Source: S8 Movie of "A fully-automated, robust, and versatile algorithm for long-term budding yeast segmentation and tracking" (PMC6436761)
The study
The authors wrote software that finds the boundary of each budding yeast cell (Saccharomyces cerevisiae) in time-lapse microscope images and tracks the cells over time. They test it on different cell shapes, objectives and imaging methods. It starts from the last time point and works backwards.

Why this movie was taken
It is the test case of sporulating cells. Diploid cells (strain YL50, which carries several fluorescently tagged proteins, including the vacuole-boundary marker Vma1-GFP) are held in a microfluidic chamber at 25°C in YNA, an acetate sporulation medium. Both panels show the same colony in phase contrast (40X objective); no fluorescence is displayed. Left: phase image with computed cell outlines, apparently one colour per cell, used as identity labels only. Right: phase image alone. Bright halos around cells are a phase-contrast effect. One frame every 12 min, clock printed from 0.2 to 20.0 h. No scale bar. It is not stated whether these outlines were computed from phase alone or from a phase plus GFP composite.

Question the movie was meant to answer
How do the cells' appearance and shape behave over 20 h in this medium, and how well do the outlines follow each cell?

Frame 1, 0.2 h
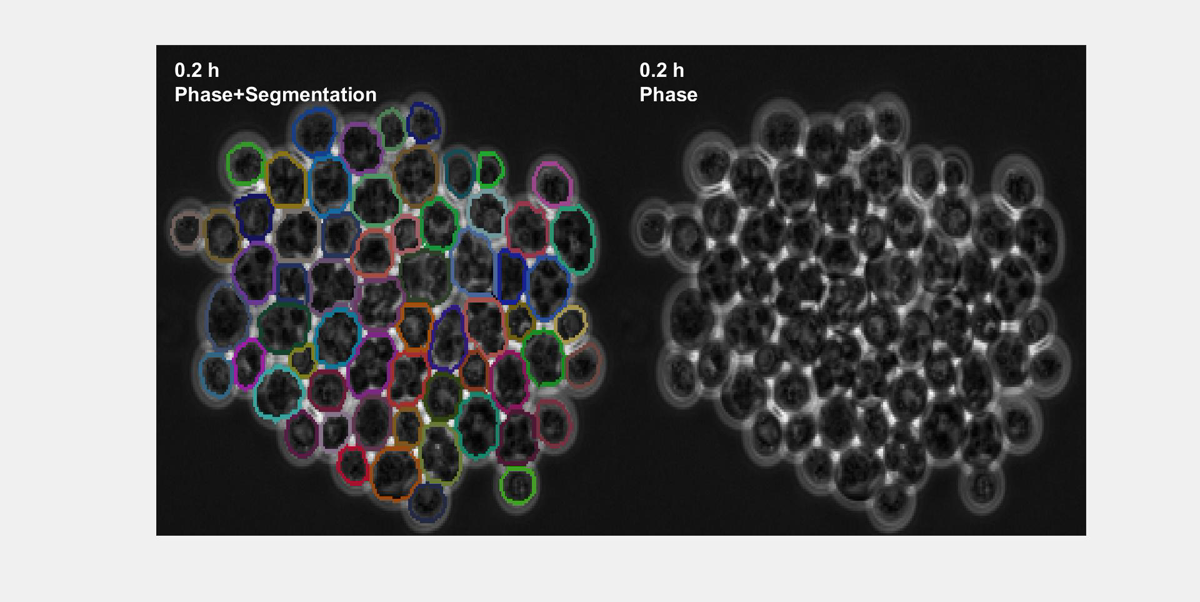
These are diploid budding yeast, each a walled cell with a nucleus, vacuole, mitochondria and storage granules, held as a crowded single layer in acetate sporulation medium. In other work, starved diploids with only a non-fermentable carbon source respire the acetate, stop budding and switch on the regulator Ime1. They then replicate their DNA, pass through two meiotic divisions and wrap each haploid nucleus in a prospore membrane, so that up to four thick-walled spores form inside the mother cell, now the ascus. Commitment and timing vary between cells. The movie asks how this remodelling changes cell appearance and shape over 20 h, and whether outlines tracked backwards from the last frame can follow it.

At 0.2 h the cells do not all look vegetative. Most are round to oval and mottled, but a few of the larger interior cells, such as one left of centre, already hold two to four separate dark bodies, so some may have begun to differentiate before the clock starts. I see no convincing spore tetrads. Neighbours press flat faces against each other in the interior, while cells at the colony edge stay rounder. Small cells sit among large ones, probably daughters from recent budding, though phase alone does not show whether any remain attached. The mottling reflects refractive differences among organelles and cannot reveal meiotic stage. Nearly every cell carries one closely fitting outline.

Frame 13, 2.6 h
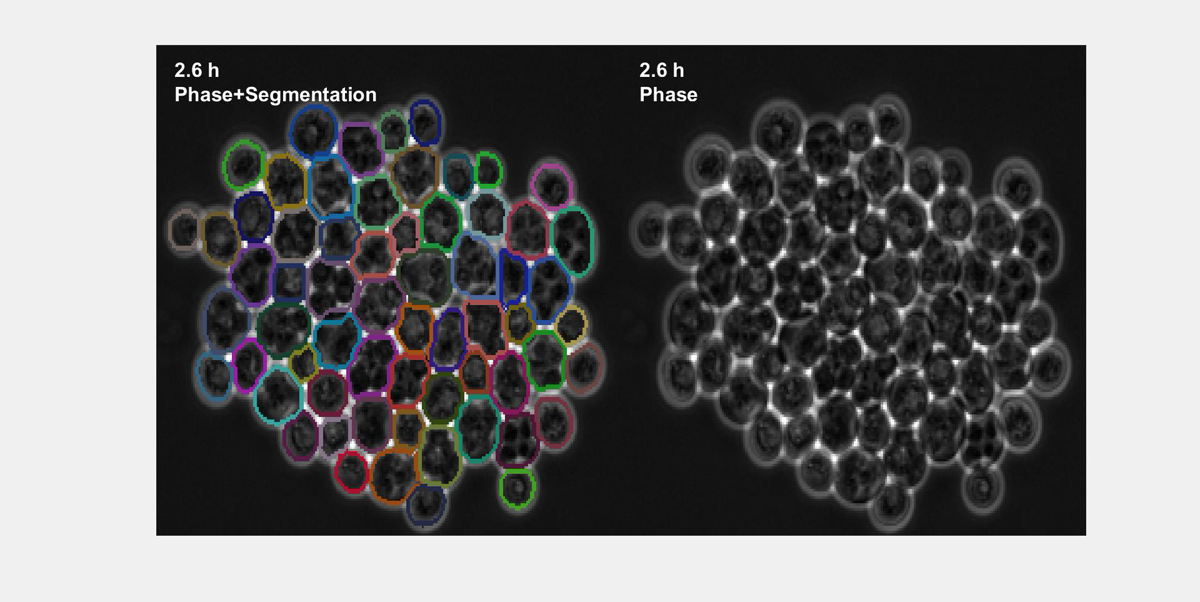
The cells have apparently stopped proliferating and are reorganising internally, fast and individually. Over 2.4 h I see no new buds or added cells, and neighbours keep their places, which fits starved diploids respiring acetate rather than dividing. The mottling rearranges between time points, so vacuoles, storage bodies and other organelles are probably moving and being remodelled.

A few cells now hold distinct clusters of dark, rounded bodies. The clearest, near the lower right edge, shows a four-part pattern that emerges by about 1 h and stays crisp at 2.6 h; another lies left of centre, its dark discs separate by about 1.4 h. A cell at the upper edge reaches a similar state abruptly: a large smooth domain fills part of it from about 1.2 to 2.4 h, and at 2.6 h several dark bodies have replaced it. Dark means optically dense in phase, so these could be early spores wrapped in prospore membranes, but storage granules or lobed organelles could look the same. Spores this early would suggest that starvation began before the clock.

One interior cell below left of centre also holds a large smooth domain, probably an enlarged vacuole, that shifts from point to point. Its outline becomes wedge-shaped along that domain's edge, so a boundary error is likelier than shrinkage. Other outlines change little.

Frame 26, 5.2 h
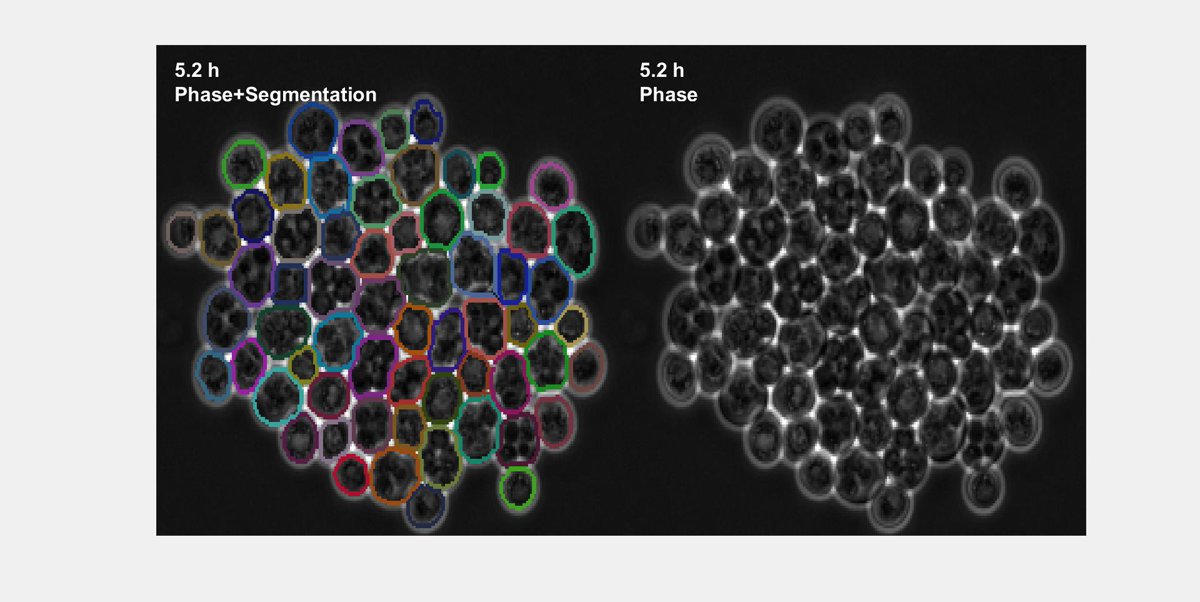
The first abrupt collapse inside a cell happens now, while the rest of the colony keeps rearranging without dividing. In a cell a little below centre, a cluster of dark bodies persists to 4.4 h; at 4.6 h, one time point later, the cell is visibly smaller and holds paler rounded bodies, and it stays so. Its neighbours barely change at that moment, so this is neither focus nor drift. In other work, the mother cell's vacuole ruptures during spore maturation, which compacts the ascus (PMC10890087); that would fit, but death with loss of turgor could also shrink a cell, and no vacuole marker is shown.

The four-part pattern near the lower right edge persists, as does the cluster left of centre. Several other cells, including one above centre and one on the left edge, show more separate dark bodies by 5.2 h. Such stability argues for lasting compartments, possibly spores forming, over passing organelle positions.

Other cells slowly enlarge: several round cells, at the edge and in the interior, are now roughly 10–15% larger in outline than in the first 2 h, without budding. They still gain material or water. The wedge-shaped outline below left of centre flattens further by 3.0 h, then returns to a fuller shape by 3.8 h as mottling reappears, which confirms a boundary error. A nearby outline's brief spur into its neighbour is probably another.

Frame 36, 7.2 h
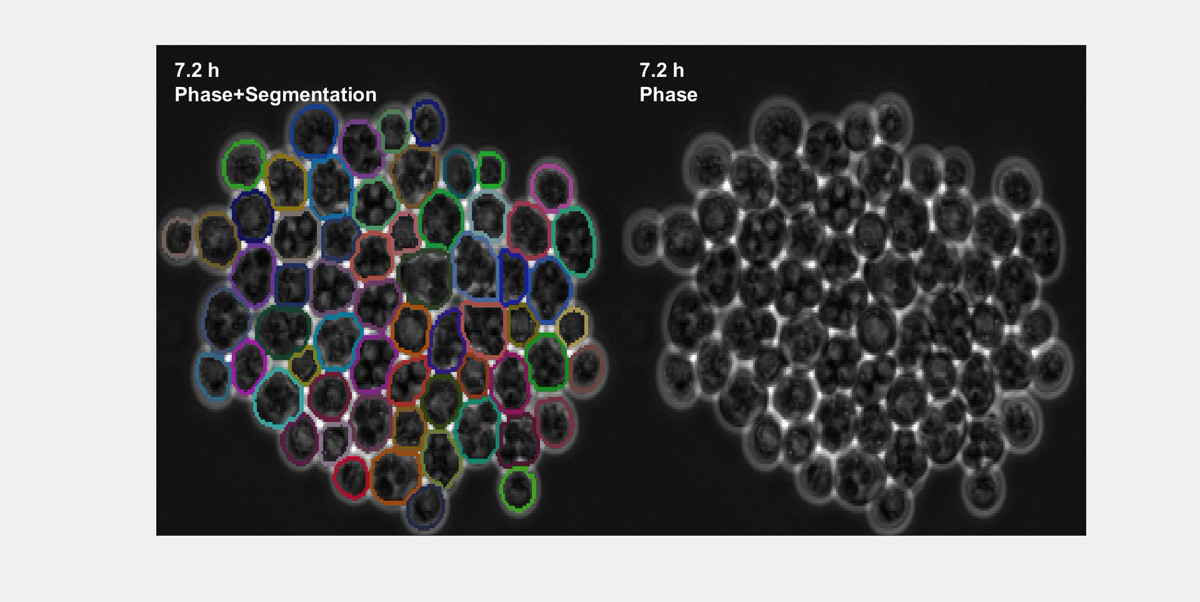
Several cells collapse one after another and expose rounded compartments, so the change is abrupt within each cell though spread over time in the colony. The cell above centre switches at 5.4 h, one just below centre and another near the centre at 5.6 h, the one left of centre at 5.8 h, and one low in the interior at 7.0 h. Each takes a single 12-min step: the cell loses roughly a tenth to a sixth of its outlined area, and its dark bodies give way to a few paler round bodies set in dark surroundings, clearest in the cell above centre with four.

Vacuole rupture around finished spores would explain a sudden loss of volume together with a sudden change in contrast. In other work, that rupture compacts the ascus (PMC10890087) and releases proteases that digest leftover mother-cell contents (PMC6711709). Pale bodies alone would not be enough, because vacuoles also look pale in phase. The collapse makes spores likelier than lobed vacuoles, but no spore wall or vacuole marker is shown.

Other cells stay finely mottled or keep enlarging slowly, consistent with variable progress. The four-part pattern near the lower right edge becomes less distinct after about 6 h without any shrinkage, so organelle rearrangement or focus may blur it. I see no new buds. One outline right of centre stays square without clear matching wall deformation, probably a boundary error.

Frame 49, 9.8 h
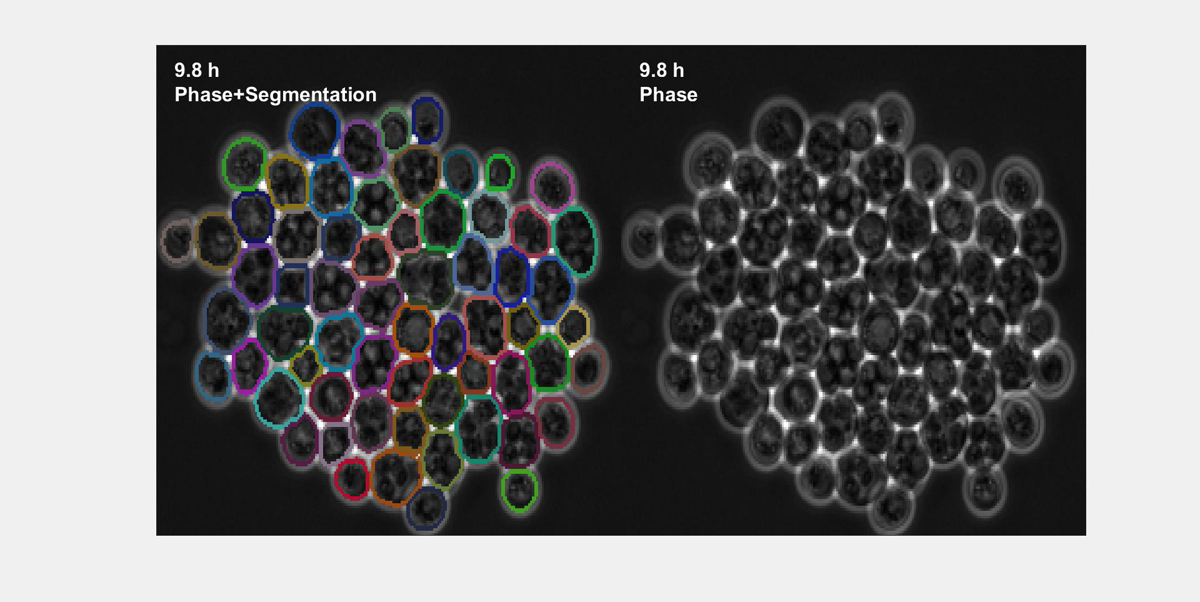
Collapse continues in other cells, while those that collapsed earlier hold their compartments still. The cell above centre keeps its group of four pale bodies from 7.2 through 9.8 h, as does the cell just below centre. Such persistence after a sudden loss of volume favours spores inside an ascus over lobed vacuoles, though no spore-wall marker confirms it.

Four more cells contract within a time point or two. The one just below the lobed cell above centre and a narrow one right of the smooth central cell do so near 8.0 h, one right of the large central cell at 8.6 h, and one toward the upper right edge at about 8.8 h. The 8.6 h cell shows pale round bodies in dark surroundings at once, as in the earlier collapses; in the upper right cell the bodies are harder to resolve. The timing differs between neighbours sharing one medium, so each cell probably runs its own clock.

The smooth cell near the centre behaves oppositely: a broad pale body fills most of it, and its outline slowly enlarges. This is probably a large vacuole in a cell that has not sporulated, much as vacuoles look in cycling cells.

I see no new buds. Borders right of centre become clearer by about 8.6 h because real contraction there opens bright gaps; the square outline beside them tightens to a closer oval at the same time, correcting its boundary error.

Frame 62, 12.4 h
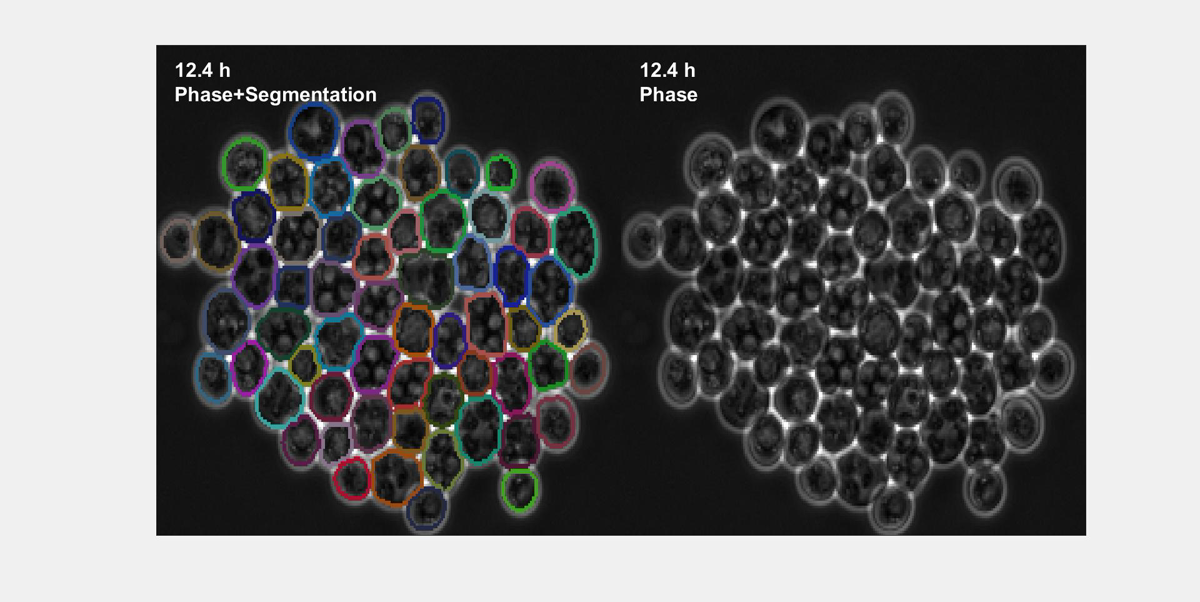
More cells pass through the same sudden collapse, one by one, and come out with rounded compartments that last. A cell near the right edge contracts at 10.0 h, one in the left interior at 11.0 h and one near the upper edge at 11.4 h. The upper-edge cell shows the sequence best: by about 9.2 h its mottling resolves into several dark discs with bright points between them; these hold until 11.2 h. At 11.4 h the cell is narrower, with about a fifth less outlined area, and three pale round bodies stand in dark surroundings. The unmarked phase image narrows too, so this volume loss is real.

The dark discs are probably spores already enclosed before the collapse, and the loss of the surrounding mother-cell contents would then change their contrast. Vacuole rupture with compaction of the ascus fits, and the orderly bodies left behind make simple death less likely, though neither can be tested here.

A cell right of centre makes a similar change in contrast at 10.0–10.4 h, dark discs giving way to bright round bodies, but without measurable shrinkage. The cells above and just below centre keep their pale bodies. The smooth cell near the centre keeps its single broad interior and goes on enlarging, so it may be delayed or not sporulating. I see no new buds.

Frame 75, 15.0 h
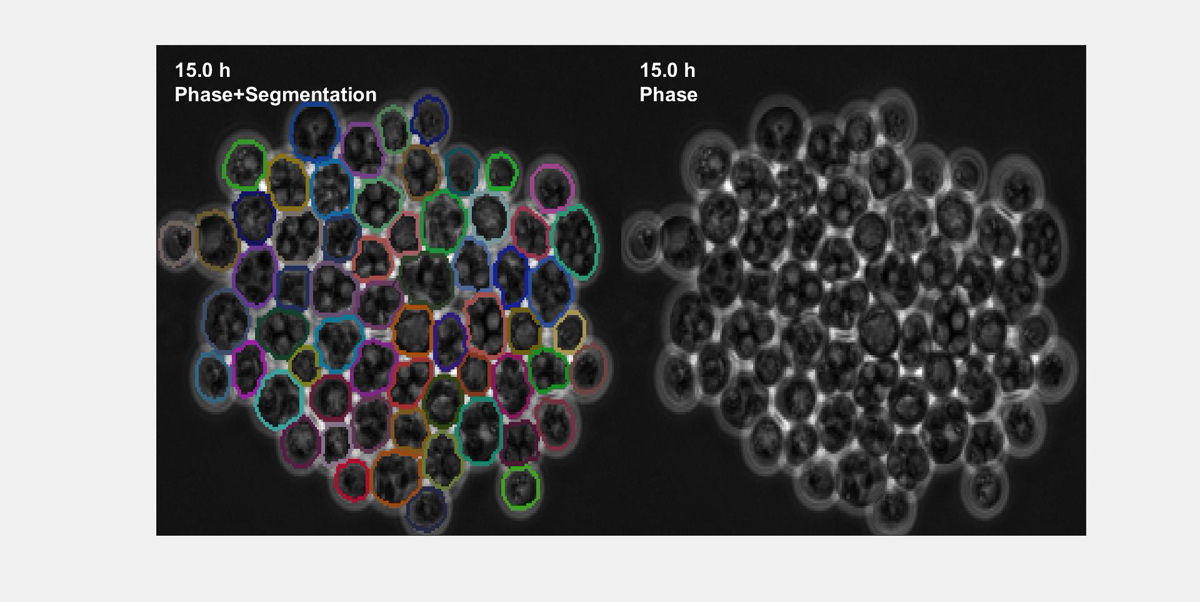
The cells that have collapsed now hold their layout rather than building it. Those above and just below centre, right of centre and near the upper edge keep the same pale round bodies from 12.4 to 15.0 h, even as focus drifts. Hours of fixed arrangement strengthen the case for spores in asci, since vacuole lobes would more readily fuse or move, but phase still cannot confirm spore walls.

One more cell joins them: the cell near the lower right edge, the first to show a four-part pattern, contracts at 14.6 h. Bright gaps open around it and a few small pale bodies appear in its dark interior. If its dark bodies were spores from the start, it waited more than 13 h before collapsing, while the cell left of centre waited only about 5 h; so spore formation and ascus collapse may be separately timed.

Other cells remain changeable. One low in the interior shows a rounded pale body with dark spots at 12.4 h, looks mottled by 13.2 h and has a pale body again at 15.0 h, probably a mobile vacuole rather than a settled spore. The smooth cell near the centre still shows no lobes.

The narrowed upper-edge cell does not re-expand, so its volume loss is lasting. I see no budding; the broader halos and rougher outlines at 13.8 and 15.0 h reflect defocus, not shrinkage.

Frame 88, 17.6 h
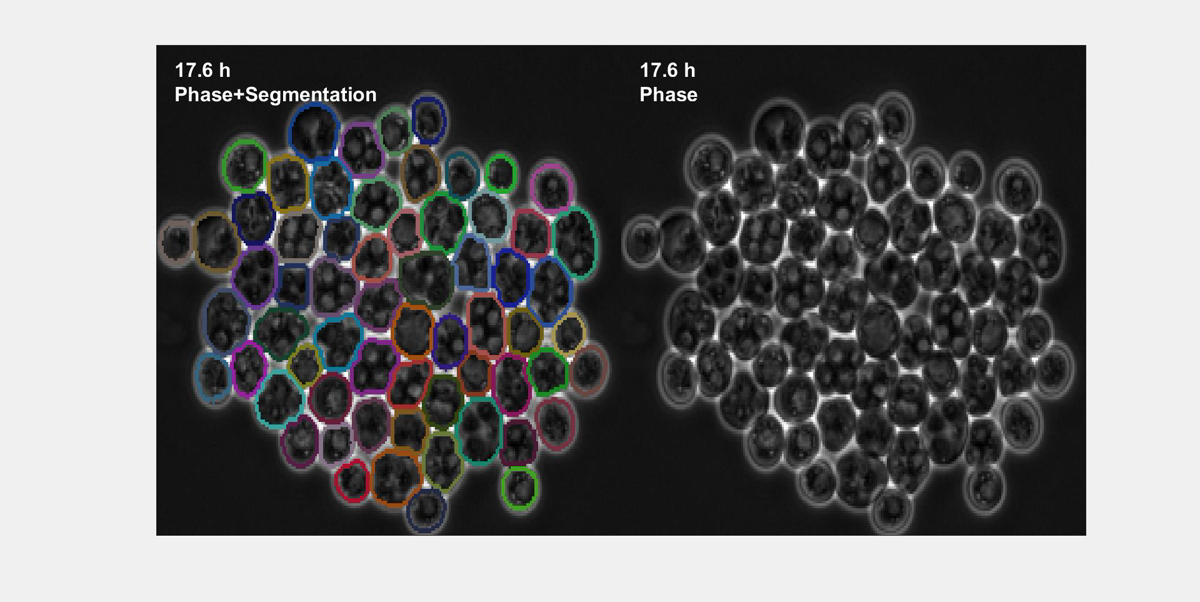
Three more cells now compact, close together in time. In the upper left interior, a cell that has long held pale bodies keeps them until 16.8 h; at 17.0 h the same bodies are brighter, separated by thin dark lines, inside a squarer cell with brighter borders, and this persists at 17.6 h. The position of the bodies barely changes across this step, so they existed before it. Its neighbour on the right contracts at 16.8 h and a cell in the lower interior at 17.2 h, both with wider bright gaps around them. Focus alone cannot cause this, because other neighbours change much less.

Loss of mother-cell contents around spores that were already enclosed would raise their contrast and let the wall draw in around them. In other work, vacuole rupture late in sporulation does this (PMC10890087), but no Vma1-GFP is shown here to test it.

The lobed cells above and right of centre keep their arrangement, strengthening the spore reading. The smooth cell near the centre still has no lobes and probably has not sporulated. Elsewhere mottled interiors keep shifting, so progress remains uneven. I see no new buds, and the edge outlines smooth as soon as focus returns at 15.2 h, confirming that their earlier roughness was not shrinkage.

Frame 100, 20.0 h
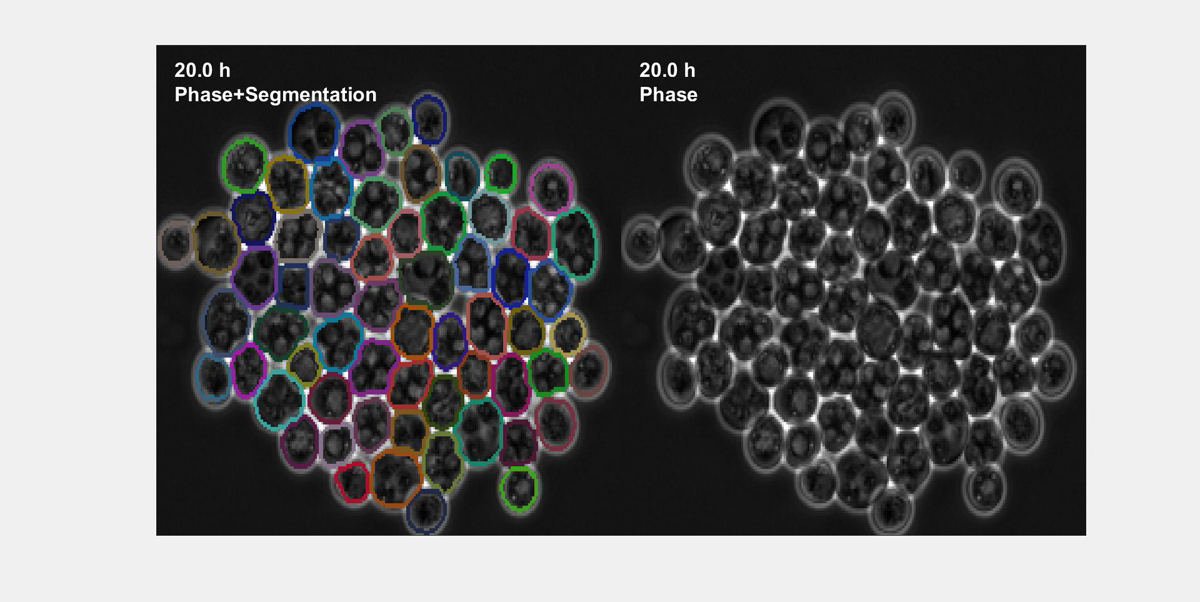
The colony ends the movie as a mixed population: collapsed, probable asci beside cells still remodelling, enlarged or perhaps failing. The lobed cells above and right of centre keep their main arrangement to 20.0 h, as expected if walled spores hold their positions. Near the right edge, one more cell collapses at 19.4 h: it loses area in one step, bright gaps open around it and its pale domains become crisp bright bodies, repeating the earlier sequence. Sporulation is therefore still finishing in some cells when recording stops.

The large central cell changes abruptly without shrinking. At 17.8 h a sharply bounded dark body with a paler core appears in it and largely holds its place to 20.0 h, beside another dark domain. These could be spores forming late, since similar dark bodies preceded collapse in other cells, but that is a guess.

An upper left cell keeps churning instead: its pale folds and dark streaks change shape at nearly every time point, so they are probably vacuole or other membrane compartments in motion, not fixed spores; autophagy or decline could do this. A low interior cell replaces its pale body with mottling only at 19.8–20.0 h, too late to judge. The smooth central cell remains unlobed.

I see no budding. The outlines keep following the walls through slow enlargement in some cells and sudden contraction in others, apart from brief boundary errors.

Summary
Diploid yeast starved in acetate stop proliferating and rebuild their interiors. In other work, they respire acetate, complete meiosis and wrap the haploid nuclei into spores inside the mother cell, the ascus; the mother cell's vacuole later ruptures and the ascus compacts (PMC10890087). Here I see no convincing new buds over 20 h. Some cells hold separate dark bodies from the first hour or so, including a four-part pattern near the lower right edge. From 4.6 h, cells collapse one at a time, usually within one 12-min step: most contract by roughly a tenth to a fifth, and in the clearest cells pale round bodies stand out in dark surroundings and then stay put. Clear cases are at 4.6 h below centre, 5.4–5.8 h above, below and left of centre, 8.6 h right of the large central cell, 11.4 h near the upper edge, 14.6 h near the lower right edge, 17.0 h in the upper left interior and 19.4 h near the right edge. About 19 of 63 cells make such a switch. They are probably asci, although no spore wall or vacuole marker is shown. Many other cells slowly enlarge, keep churning or stay unlobed.

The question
The movie answers this largely. Appearance changes strongly and unsynchronously, from mottling or dark discs to lasting pale bodies. Shape changes in two opposite ways: sudden contraction in probable asci, and slow enlargement in others, with at least 15 cells gaining 15% or more of their outlined area. Most cells stay round to oval. Most outlines follow the phase borders and keep their identities through both. Errors are local and temporary: a wedge-shaped outline that recovers by 3.8 h, a square one corrected by 8.6 h, and rough edges during defocus at 13.8 and 15.0 h. A companion movie of the same colony (S9) shows the same outlines labelled as computed from composite images, beside phase-only outlines that are often more ragged or cut inside cells, so the good fit here does not come from phase alone. Without reference outlines I cannot measure accuracy.

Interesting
1. *Neighbours in the same medium collapse up to about 15 h apart (4.6 to 19.4 h), or not at all.* The cells that collapse are clearly larger at the start than those that do not, so size or stored reserves may influence who sporulates; other work found that cell size did not affect the timing of meiotic divisions, while Ime1 levels did (reported in PMC5100854). The size difference is measured; its cause is a guess. Track an Ime1 reporter and a nuclear marker, and compare with cell size and birth history.

2. *Cells that do not collapse often enlarge for 20 h without budding, such as the smooth cell near the centre and one on the left edge.* They could be growing, swelling as a large vacuole fills, or flattening. Confidence in the enlargement is good, since composite and phase-only outlines both show it; its cause is open. Measure volume in z-stacks, with a meiotic reporter and a viability dye.

3. *Collapse can follow the dark bodies after very different delays: about 4–5 h left of centre, about 2 h near the upper edge, more than 13 h near the lower right edge.* If the dark bodies are spores, enclosure and vacuole rupture are separately timed. I have moderate confidence in the sequence and low confidence in the identity of the bodies. Check whether Vma1-GFP boundaries vanish exactly at the contraction, and add prospore-membrane, spore-wall and viability markers.

